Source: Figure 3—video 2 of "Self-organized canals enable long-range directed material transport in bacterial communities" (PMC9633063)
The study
The authors grow Pseudomonas aeruginosa colonies on soft agar plates and study open, fluid-filled channels with a free upper surface (which they call 'canals') in which fluid and cells flow. They ask how these channels arise and what drives the flow.

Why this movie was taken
It follows one channel at an early stage of its development. The strain is PA14 flgK::Tn5, which lacks flagellar motility but keeps type IV pili. Cells carry a plasmid with PrhlA-gfp(ASV), a short-lived GFP reporting current activity of the promoter for synthesis of rhamnolipid, a biosurfactant. Single-panel fluorescence microscopy, shown in grey: brighter means more GFP signal; the dark band crossing the frame is the channel course, darker because it holds fewer cells. The printed clock (hh:mm:ss) runs from 00:00:00 to 01:05:20 over 39 frames, about 1 min 43 s apart if evenly spaced. Scale bar 125 µm.

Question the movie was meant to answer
What happens, if anything, to the position, shape and width of the channel course over about an hour?

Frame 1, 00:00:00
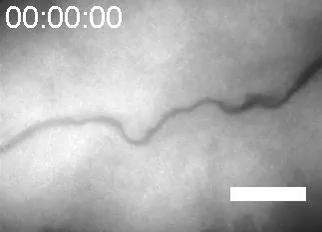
A dense *Pseudomonas aeruginosa* colony is split here by a narrow, fluid-filled course that holds fewer cells than the packed populations on either side. The flgK mutant cannot assemble working flagella, so cells cannot swim along the channel. They can still pull themselves over surfaces with type IV pili, or be carried by moving fluid. From other work, rhlA is switched on by quorum sensing at high density, and its product leads to rhamnolipids, which lower surface tension. Uneven surfactant at a free liquid surface can pull fluid along, so rhamnolipid gradients are a plausible driver of flow, though a still frame cannot test this.

The banks show broad PrhlA-GFP signal, so many cells there are expressing, or have very recently expressed, the rhamnolipid synthesis gene. The signal is patchy, although uneven cell depth or illumination could contribute. The course is already continuous but sinuous, with one deep bend and several smaller kinks. It is roughly 10–15 µm wide along much of its length, broader and darker toward one end, where it probably holds fewer cells or is more fully opened. The hour ahead tests whether this early path stays fixed, or whether its banks erode, fill in or shift.

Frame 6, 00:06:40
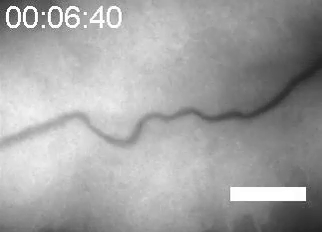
The channel is rerouting itself through the colony: cells are being lost from one bank and added to the other, so the course migrates while staying open and mostly keeping its original width. In under seven minutes the deep bend and neighbouring crests shift about 25–35 µm in the same direction along the course, toward its fainter end. The patchy PrhlA-GFP pattern in the banks stays in place, arguing against drift of the whole field.

Growth is too slow for this, and a pilus-driven retreat would need unusual coordination. More likely, flow strips loosely held cells from one side of each bend and cells settle or slump in on the other, much as a river meander migrates. By 01:20 the deep bend has swollen to roughly 25 µm and become a flat-floored trough about as deep as before; by 06:40 cells have refilled it to about 13 µm. The wide kink near the darker end also fills and straightens by 01:20, so part of the breadth noted earlier was temporary. Bank loss and refilling can therefore fall out of step locally for a few minutes. Flow itself is not resolved here, so its direction and the role of rhamnolipid remain untested.

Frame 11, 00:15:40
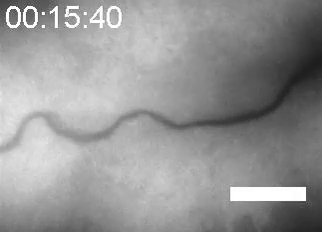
The channel keeps migrating toward its fainter end while simplifying its path: cells give way on one flank of each bend and close in on the other. The deep bend and the crest beside it each travel about 60–70 µm in nine minutes, roughly 7 µm/min, while the PrhlA-GFP patches stay put. That shared direction supports the meander-like migration proposed earlier over random bank collapse.

The small kinks beyond the deep bend do not survive. The channel swells to about 25–30 µm there at 08:40, then farther toward the darker end at 10:20, and has narrowed again by 14:00, leaving one broad crest that jumped about 40 µm between 10:20 and 12:00. Probably a loosened bank gives way, fluid occupies both old and new paths, then cells refill the abandoned one. Refilling within minutes is too fast for growth, and even a short-lived GFP would not switch so quickly, so cells must be moving in. By 15:40 the deep bend itself has swollen to about 20–25 µm and flattened. The previously straight reach at the fainter end now bends as the crest moves into it.

Beside the darker end, one bank loses about 18% of its signal, against about 7% beside mid-course, as the cell-poor band there widens. Local cell loss or thinning would fit, though lower reporter content would look the same. Flow direction remains unseen.

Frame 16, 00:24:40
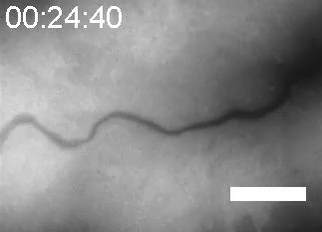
The colony is still rerouting its channel toward the fainter end, but the banks are now giving way more slowly. The crest nearest mid-course travels about 30 µm by 19:20, then about 10 µm over the next five minutes; the outermost crest moves some 17 µm by 17:20 and then nearly stalls. The earlier 7 µm/min is therefore not a constant rate. Flow may have weakened, or cells in these banks may be better packed or held by matrix; the fluorescence cannot separate these.

The swollen outer trough refills, narrowing from about 19 to 12 µm. As cells close its leading side, its low point swings back about 15 µm toward the darker end by 17:20 before advancing again, so the shared direction has brief reversals. Elsewhere width changes little, and cell loss and refilling remain roughly balanced.

The bends persist and become more lopsided: the mid-course crest steepens on its leading flank as the troughs on either side deepen by about 10 µm. That fits uneven bank erosion better than a uniform push on the colony. Toward the darker end, the smooth reach acquires a new step-like bend from about 21:00, and the cell-poor region broadens beyond it, probably through local erosion or cell thinning. New curvature is thus arising as older bends slow.

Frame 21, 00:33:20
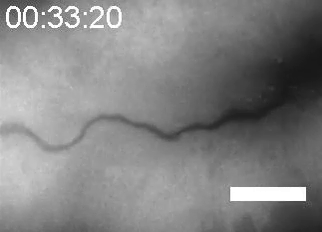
The channel is still migrating toward its fainter end, but bends now move at different speeds and one takes a sudden shortcut. The mid-course crest and the trough ahead of it each travel about 22 µm, or 2–3 µm/min, while the next trough, toward the darker end, barely advances and instead deepens by about 7 µm. Local bank strength or flow probably differs along the course.

The sudden step is at the outermost bend. Between 28:00 and 30:00 the channel there swells to roughly 30 µm, then narrows to about 20 µm by 33:20 along a flatter path, its crest some 15–20 µm lower. This resembles the 08:40 sequence and supports a bank breach followed by cells filling the abandoned limb, probably before their numbers could grow appreciably. The mid-course crest loses the sharp step it had at 21:00, but its leading flank stays nearly as steep, so its lopsidedness persists.

Closer to the darker end, a formerly straight reach gains a small kink and the cell-poor region spreads, so new curvature keeps arising there. The PrhlA-GFP patches hold position; flow remains unseen.

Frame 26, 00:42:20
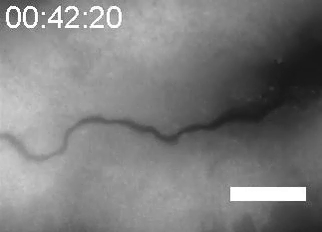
The outer bends are growing as they migrate toward the fainter end, because the banks lose cells faster than the bends are straightened. The outer trough travels about 30 µm and the crest behind it about 15 µm, while the height between them rises from roughly 52 to 65 µm. The outermost crest passes almost out of view. The next trough, toward the darker end, stays in place and deepens by only about 4–5 µm, so its banks probably resist sideways erosion.

The limb joining crest and outer trough moves fairly steadily but changes shape. At 37:00 it becomes ragged and locally darker, as if bank cells are being torn away; by 38:40 it is a steep step with sharp corners, which round off by 40:40 while the trough advances about 10 µm. Flow cutting corners, then cells filling the slack side, would explain this. The leading flank steepens further, from about 60 to 70 degrees, and stays so. The PrhlA-GFP patches keep their places and dim only slightly, so this rerouting needs no visible switch in expression.

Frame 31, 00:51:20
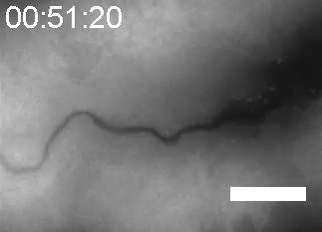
The colony's outer bends keep growing because cells are lost from their outer banks faster than the path straightens. The outer trough travels about 30 µm toward the fainter end and cuts about 20 µm deeper. Its height to the neighbouring crest rises from roughly 65 to 95 µm, with little lasting change in channel width.

The crest takes a less direct route. Until 46:00 it stretches and its high point shifts toward the darker end, another brief exception to the shared direction, while a step forms just beyond it. By 47:40 the channel swells to about 20 µm around that step and the crest becomes a sharper bend nearer the fainter end. Cells close the excess width more gradually than the channel opened, mostly by 51:20, leaving a path up to about 15 µm to one side. This further breach-and-refill episode suggests repeated local bank failure, probably followed by cells carried or slumping in.

The trough toward the darker end hardly moves, supporting locally resistant banks. The PrhlA-GFP pattern stays broadly stable, and flow remains unseen.

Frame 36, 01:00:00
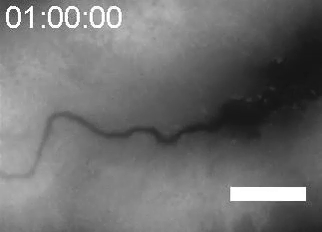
The colony is still moving its channel toward the fainter end, but the outer meander is now changing shape more than growing. Cells give way fastest at the crest, which shifts about 35 µm, mostly before 53:00, while the corner of the outer trough moves only about 13 µm. The limb between them therefore steepens, and their height difference rises only from about 95 to 103 µm. Bank loss and refilling probably still nearly match, since width changes little here.

The formerly flat reach beyond the crest sags by about 9 µm from 54:40 onward, making a new trough and a small crest. The next trough toward the darker end stays put, consistent with resistant banks there.

Where the channel meets the darker end, the cell-poor area spreads about 20–25 µm into one bank and less into the other, without refilling. Flow may be carrying cells away faster than they are replaced, though local thinning is possible. Bright spots within it, probably cell clusters, stay fixed, perhaps held by matrix. The bank PrhlA-GFP pattern remains stable.

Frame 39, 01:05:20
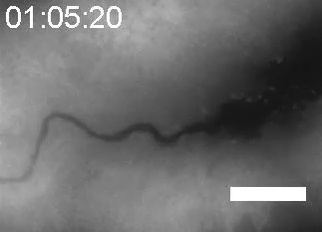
The colony is still shifting its channel toward the fainter end, while a younger meander grows nearer mid-course. The outer crest moves about 10 µm in just over five minutes, roughly 2 µm/min, and almost stops at the end. The outer trough rounds its sharp corner and deepens by about 7 µm, so their height difference rises only to about 109 µm. Flow probably wears away the corner while cells fill its inner side.

The newer trough deepens by about 5 µm as its neighbouring crest rises about 3 µm, nearly doubling that bend's height to about 18 µm. Opposite displacements favour local bank erosion and filling over a shift of the whole colony. The trough beyond them remains in place, and the cell-poor end hardly spreads further.

Over the hour, the course has thus changed position and shape greatly while mostly keeping its width. The PrhlA-GFP patches have kept their places, but the banks have dimmed: by about 40% beside mid-course and 45–65% beside the darker end, yet only about 10% in the brighter bank nearest the fainter end. That could reflect lower promoter activity with reporter turnover, thinner banks, or bleaching under uneven light. No local brightening or dimming accompanies the moving bends, which neither tests nor excludes rhamnolipid-driven flow.

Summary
This *P. aeruginosa* colony holds a narrow, cell-poor fluid course between dense banks expressing the rhamnolipid synthesis reporter. Bank cells are lost on one flank of each bend and fill in on the other, so the channel moves while staying open. The likely cause is flow eroding loosely held cells, but flow is never resolved. From 00:00 to about 15:40 the bends travelled fast toward the fainter end, near 7 µm/min on average with one jump of about 40 µm between 10:20 and 12:00, and small kinks disappeared. Migration then slowed to about 2–3 µm/min for much of the rest, with faster jumps and brief local reversals. At 01:20, 08:40–10:20, 15:40, 30:00 and 47:40 the channel swelled locally, then refilled within minutes, several times along a new path, probably after bank breaches. The outermost bend flattened after one such breach near 30:00 and left view. The meander behind it stayed 40–50 µm high for the first half hour, then grew from about 52 µm at 33:20 to 109 µm at 01:05:20, while a younger bend formed from about 54:40. At the darker end, the cell-poor area spread from the early minutes without refilling.

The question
The course did not stay fixed. Its main crest moved about 250 µm toward the fainter end (compare 00:00:00, 15:40, 33:20, 51:20 and 01:05:20). Its shape was remodelled: early kinks vanished, the outer meander grew and steepened, and a new bend formed. Width stayed roughly 10–15 µm along most of the sinuous reach, up to about 20 µm at times toward the fainter end early on, apart from brief swellings to 20–30 µm. The darker end opened into a much broader cell-poor area by 33:20, and more so by 01:05:20. The movie answers clearly for position and shape, and fairly well for width, since the edges are diffuse at the darker end. It does not show why the course moves, because neither flow nor surfactant is visible.

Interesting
1. The bends share one migration direction. Models of rivers find that meanders develop from instabilities carried downstream (PMC6774324), so flow may run toward the fainter end. Companion movies of this strain fit that: near a colony tip, material streams along the channel toward the tip between still banks, and in a developing channel both the kinks and the broad cell-poor area behind them advance toward the tip. The fainter end here is therefore probably the tipward, downstream end. I am confident of the direction of migration, but unsure of flow. Tracking beads or sparsely labelled cells would test it.

2. One trough stayed within a few micrometres along the course from 33:20 to 01:05:20 while its neighbours moved. Matrix-rich or denser banks may anchor it there, and also hold the fixed bright clusters in the cell-poor area. The pinning is clear, but its cause is a guess. Staining Psl and Pel, or comparing matrix mutants, would test it.

3. The bank GFP signal falls over the hour while its patches stay in place, and it falls unevenly: about 40% beside mid-course, 45–65% beside the darker end, only about 10% in the bank nearest the fainter end. Falling promoter activity with reporter turnover, thinning banks or photobleaching could each contribute; even bleaching alone would not give such a gradient, though uneven light could. Steeper loss where the cell-poor area spreads suggests cell thinning there. I am sure of the dimming and its unevenness, but not of the cause. A constitutive second reporter, varied light exposure and colony height measurements would separate these.

